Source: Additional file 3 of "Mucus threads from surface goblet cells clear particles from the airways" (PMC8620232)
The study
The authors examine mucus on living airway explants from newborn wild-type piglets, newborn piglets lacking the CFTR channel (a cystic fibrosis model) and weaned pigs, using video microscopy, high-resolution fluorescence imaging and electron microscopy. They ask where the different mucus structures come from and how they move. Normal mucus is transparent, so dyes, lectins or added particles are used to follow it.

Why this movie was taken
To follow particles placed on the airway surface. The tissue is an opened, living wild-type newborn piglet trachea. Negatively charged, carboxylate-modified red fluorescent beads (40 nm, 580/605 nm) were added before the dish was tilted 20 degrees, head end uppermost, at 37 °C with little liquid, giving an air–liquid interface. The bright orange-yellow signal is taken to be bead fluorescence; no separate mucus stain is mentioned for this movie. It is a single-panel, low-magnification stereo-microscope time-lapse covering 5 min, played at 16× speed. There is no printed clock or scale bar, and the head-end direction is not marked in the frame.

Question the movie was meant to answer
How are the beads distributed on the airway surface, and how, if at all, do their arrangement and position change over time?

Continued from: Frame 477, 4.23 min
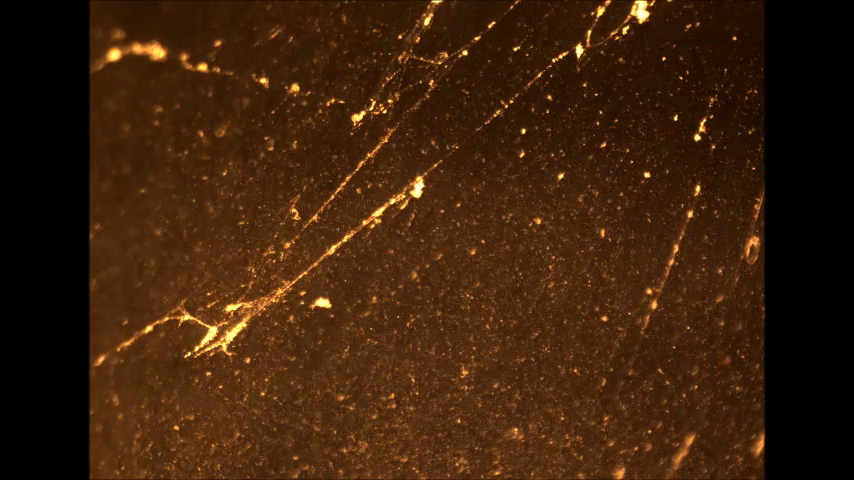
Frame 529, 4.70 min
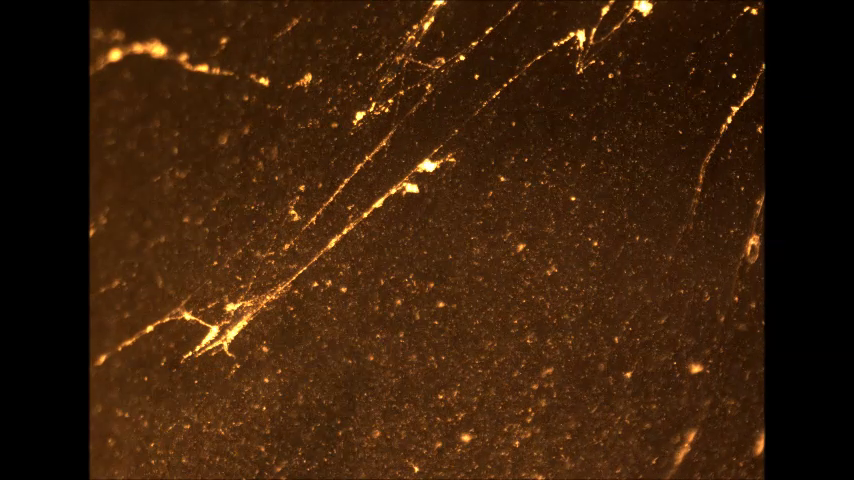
Cilia probably keep loading mucus onto the held tangle, whose growing tip now yields slightly under the load. The packed material there compacts within about ten seconds, then creeps forward and puts out a short extension. It covers only about a sixth of the distance travelled by the bright free clump, so my description of it as stopped was too strong: the trap slips or stretches.

That free clump's path converges with the limb. It speeds up through the interval, to nearly twice its starting pace as it reaches the flank just behind the tip. An unseen mucin link could be pulling it in, though locally stronger flow could do the same; contact is too recent to show capture.

The thread ahead of the tip still creeps, and its front clump stays beside the bent strand's corner, consistent with restraint at both ends. A loose curly strand arrives just below that junction and soon stops being distinguishable there, probably joining it. Across the tissue, a long beaded strand travels about as far as the free clump and slides past a nearly motionless ring, so adhesion rather than failing transport probably holds the ring. The tangle's base remains fixed.

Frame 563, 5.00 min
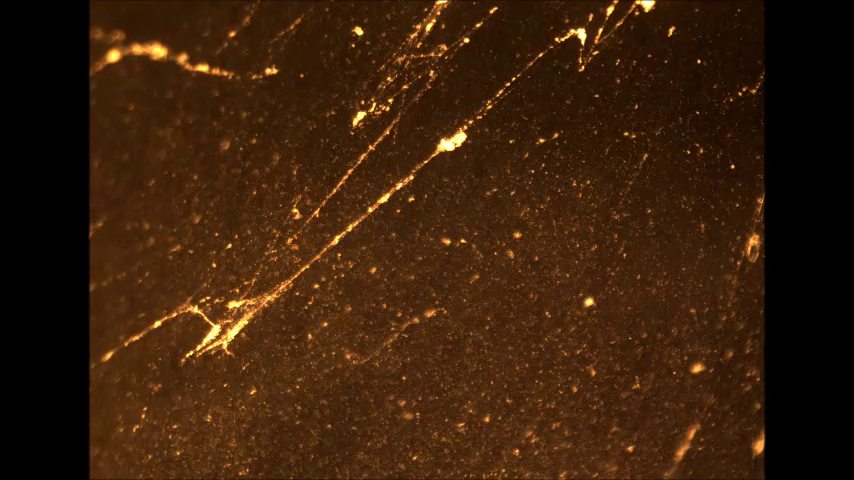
The tangle's tip captures the free clump, and pull on the enlarged load, probably ciliary, now stretches the anchored limb. The clump catches up and merges within about six seconds. The joined mass then lines up with the limb and creeps forward as one body, about a fifth as far as a bright free clump nearby, so my earlier uncertain contact now looks like adhesion.

The base stays fixed, mucus midway along the limb advances only slightly, and the tip advances most. That graded movement points to stretching or internal slippage of an anchored bundle rather than release of its base. The tip also closes the sparse gap to the forward thread, while the thread's front stays beside the bent strand's corner and bows slightly, consistent with slack building against restraint.

Across the tissue, the long beaded strand leaves while the ring stays put, and a faint strand appears upstream and travels freely. The speckle between the strands is now sparser and flows backward two to three times faster than at the start. Gathering, capture and clearance of mucus thus continue to the end against an opposing stream of loose beads, though the route toward the larynx remains inferred.

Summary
Two opposed streams run across this wild-type trachea. Mucus strands and clumps are swept one way along an oblique path, probably by cilia, which are not resolved here. Most of the fine bead speckle in the central and lower field drifts the other way from the start, and two to three times faster by 5.00 min. At 0.00 min, beads already mark strands and clumps, so collection began before filming. Resistance then shapes the mucus: strands held at the rear are drawn straight, while strands held at the front crumple (0.60–1.09 min). Holds can also give way abruptly: the long strand slips forward within a second at 0.24 min, and the brightest clump lunges out of view at about 1.82 min.

Held strands gather passing mucus at the bent strand (1.39–2.70 min) and at a tethered strand near the field edge (2.70–3.04 min). The central tangle keeps its base, while its limb lengthens, loads at its tip from 3.86 min, and merges with a free clump by 5.00 min. By then a nearly continuous beaded line runs from its base to the bent strand's corner. New mucus keeps entering, so gathering and clearance run together.

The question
The beads are unevenly distributed: many collect on strands and clumps, and the rest form a fine speckle between them (0.00 min). Their arrangement changes continually as mucus stretches, folds, compacts and merges (1.09, 2.35, 3.59 and 5.00 min). Free clumps cross the field along a shared path, the speckle moves against them, and the tangle's base and the ring near the field edge barely move. Speckle in the lower field thins by nearly half while the strands stay bright; capture by mucus, outflow and bleaching could all contribute.

The movie answers clearly that beads are gathered on strands and that gathered and loose beads move in opposite directions. It answers only partly how. The head end is unmarked, so neither transport toward the larynx nor uphill movement is shown, and which stream follows gravity is unknown. Mucin type and strand origin are also unseen; in earlier piglet work such beads did not colocalise with MUC5B gland bundles (PMC5596833).

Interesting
1. Loose beads flow against the mucus (0.00–5.00 min), and a squiggly clump rides with them for the first two minutes. Liquid draining down the tilt, or a return flow at another height, could explain this. I am confident of the motion, but not of the cause. Mark the head end, vary the tilt, and map bead flow at several heights together with ciliary beat direction.

2. Anchored strands trap some pieces but let close neighbours pass (3.35–5.00 min). Capture may need mucin contact at the right height. Capture is fairly certain; its cause is not. Label MUC5B and MUC5AC, track pieces in three dimensions, and repeat with uncharged beads, since beads might promote sticking.

3. The tangle lengthens from a fixed base, its tip moving most. It could be a stretching bundle or one fed from a gland opening. Lengthening is clear, but stretching and supply cannot be separated. Photobleach marks along the limb: stretching would spread them apart, whereas supply would add length at the base. Image the base for a gland duct.

